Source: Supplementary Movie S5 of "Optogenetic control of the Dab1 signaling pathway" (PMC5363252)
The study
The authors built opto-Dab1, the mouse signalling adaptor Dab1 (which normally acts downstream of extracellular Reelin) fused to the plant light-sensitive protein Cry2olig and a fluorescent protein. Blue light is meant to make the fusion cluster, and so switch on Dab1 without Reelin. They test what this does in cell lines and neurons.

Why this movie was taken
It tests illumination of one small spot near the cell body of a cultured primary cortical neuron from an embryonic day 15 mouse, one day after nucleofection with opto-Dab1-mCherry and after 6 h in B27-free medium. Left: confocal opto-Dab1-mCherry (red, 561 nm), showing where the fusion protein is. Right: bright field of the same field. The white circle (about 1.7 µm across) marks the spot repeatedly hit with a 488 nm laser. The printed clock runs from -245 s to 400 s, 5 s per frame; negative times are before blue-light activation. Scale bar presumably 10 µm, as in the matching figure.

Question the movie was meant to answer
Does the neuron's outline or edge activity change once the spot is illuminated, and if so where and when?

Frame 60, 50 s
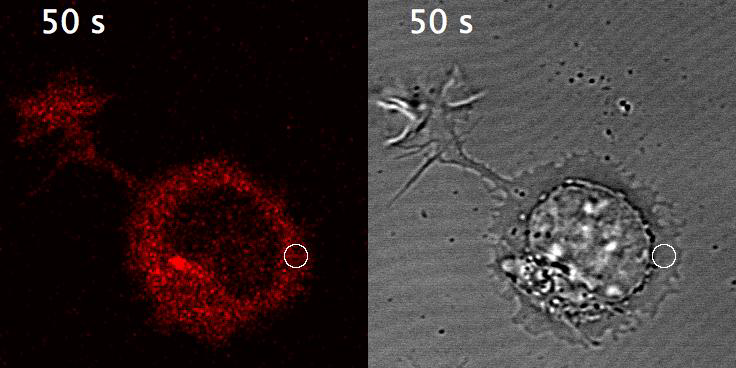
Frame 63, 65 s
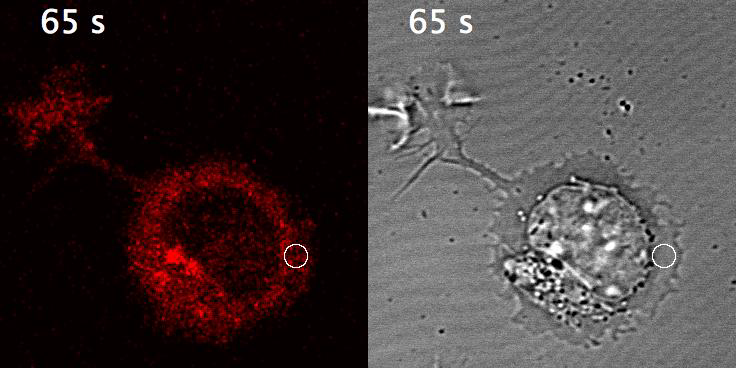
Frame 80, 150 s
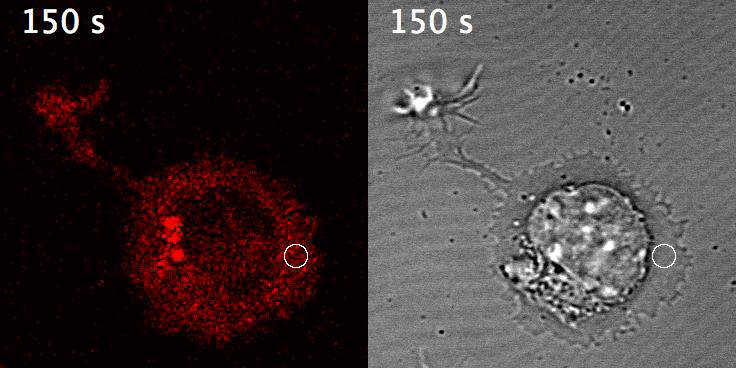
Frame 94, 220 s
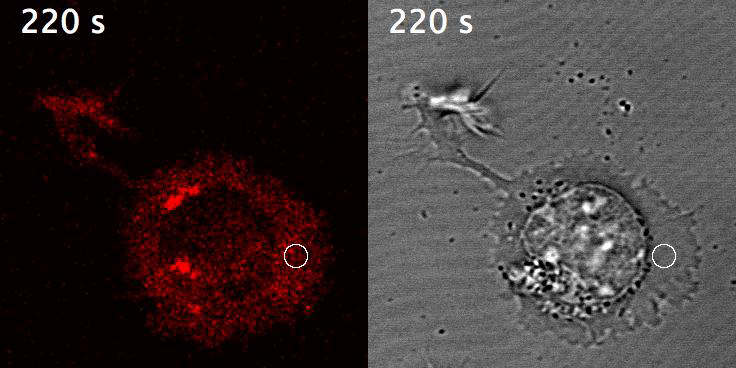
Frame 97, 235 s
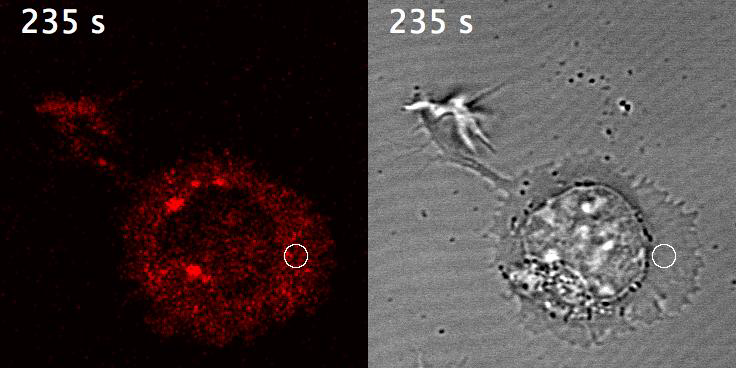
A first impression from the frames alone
Opto-Dab1 gathers first, then a previously still margin advances about 2 µm. Frames: the margin here barely moved for over 4 min of dark. Opto-Dab1 rises around the spot from about 35-50 s, the edge moves from about 60 s, and it peaks near 245-265 s with no matching gain on the granule side. Knowledge: clustered Dab1 is phosphorylated by Src-family kinases and signals to actin through Crk, Nck and PI3K. Inference: the order and place fit a local Dab1 signal with a lag of tens of seconds. If so, a Reelin-type signal can act within about a minute on one patch of a soma rather than on the whole cell. One cell with a short baseline cannot exclude spontaneous spreading.

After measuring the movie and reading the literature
Neuron edge bulges beside a blue-lit spot
In one young neuron carrying light-switchable Dab1, blue light on a small spot was followed by a 2-micrometre creep of the nearby cell edge, as the source paper reports; this movie does not show that the protein gathers at the spot before the edge moves.

The claim has two halves, and they fare differently. The order, protein first and edge second, is not shown by this movie. The local advance is.

Edge. In this one neuron the soma margin facing the lit spot was flat for four minutes of dark (SD 0.07 µm), then advanced 2.0 µm by 220-270 s, against at most about 0.2 µm on the granule side. Three red thresholds put the peak at 245-255 s, and bright field shows the same hump, visible from about 60-80 s. Locality is a bias, not exclusivity: ±60° moved 0.6-0.8 µm by mid-course, and bright-field texture on the granule side changed from the same time without net advance.

Order. Red inside the circle did not clearly exceed baseline until 80-110 s, and onset fits overlap with those of the edge. A thin rim between spot and margin looks brighter by 35-50 s, but the profile is fitted by a shift outward of 0.13-0.22 µm with no gain, while the other side shifts inward. Cytoplasm moving toward the spot explains that as well as recruitment does. The nucleus brightened too, and the east-west balance drifted before light. After 250 s the edge withdrew by nearly half while red kept rising.

Other movies. The order does appear in S7: in 2 of 2 illumination rounds of one neuron, red passed 3 SD by 12 s and outline area at 42 s and 21 s. Protrusion occurred in 3 of 3 other active movies. The 5F fusion gathered four-fold in 1 of 1 COS7 cell without protrusion. So accumulation is not simply a result of protrusion, and protrusion needs the tyrosines. Src-family kinases, PI3K, Crk and actin are inferred here; none is imaged in this cell. No light-only or 5F neuron movie was available.

The paper. Fig. 6a is this neuron, arrowed, and Fig. 6c compares 31 opto-Dab1 with 21 5F neurons; Fig. 4c plots protrusion over time in COS7, and Fig. S2D moves the spot in COS7. The text claims local expansion and a directional role for Dab1. A Cry2-based PI3K switch gives lamellipodia on some hippocampal somata; optoEphB2 has a cluster-then-shape lag.

What is left is small: neuronal timing unplotted in the paper and one partial withdrawal under light. A volume marker and the authors' existing 31 and 21 neurons would test both.

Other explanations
1. Cytoplasm or soma shift toward the spot, with lamella thickening or focus: the shift-with-no-gain fit and inward shift on the other side, nuclear brightening and pre-light east-west drift favour it as the source of the early red signal in S5, about 0.6. It does not explain the 2 µm bright-field advance. Not the whole story in S7, where disk red is 5.5x with area 1.3x.
2. Spontaneous spreading or whole-cell activation: late slow spread of 0.1-0.6 µm at far sectors and granule-side bright-field activity from the same time argue for a cell-wide component; the 2 µm hump facing the spot and the 5F neurons argue against it as the main cause. About 0.08.
3. Blue light or heat without Dab1 signalling: 5F in S3 and Fig. 6c argue against; Cry2olig alone untested. About 0.03.
4. Edge movement precedes opto-Dab1 build-up: allowed by the red fits in S5; contrary to S7 2 of 2 rounds. About 0.2 for S5.
5. Drift or display artefact for the advance: drift corrected; rim values are similar uncorrected. Under 0.02.

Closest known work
Nearest: PMC5363252 (source, opened): same cell, event and claim, with population and 5F controls; it does not plot the neuronal lag.
PMC3737352 (opened at passages): Cry2 PI3K switch in hippocampal neurons; lamellipodia at growth cones, neurites and, in 2 of 6 neurons, the soma. Same local outcome; acts at PI3K, not Dab1.
PMC5769660 (opened at passages): optoEphB2; clusters with a ~15 s time constant, phosphorylation ~50 s, protrusion collapse 1-2 min later in fibroblasts; local filopodia in dendrites. Same cluster-then-shape order; different receptor, opposite direction in fibroblasts.
PMC10320947 (opened at passages): local optoRET, F-actin-rich filopodia-like structures in axons over about 30 min.
PMC8942371, PMC4766498 (abstracts only): protrusion-retraction cycles under Rac and Rho.
Left as new: only the unplotted neuronal timing and the partial withdrawal in one cell.

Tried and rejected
My first reading, that the facing rim fills with opto-Dab1 25-40 s before the edge moves, was rejected as unproven: a shift-plus-gain fit needs no gain at 20-50 s. Bright-field ridge tracking jumped to the circle outline at several angles and was not used for timing. Shorter-window onset fit failed. Spot-disk red is too noisy (14%). Shift fits at single windows are themselves noisy (+30° jumps from 1.25 to -2.0 to 1.75 px). Nucleus registration failed before 0 s. S1 timing not used: dim baseline, frame brightness step at 0 s. A last correlation run failed on a missing file.

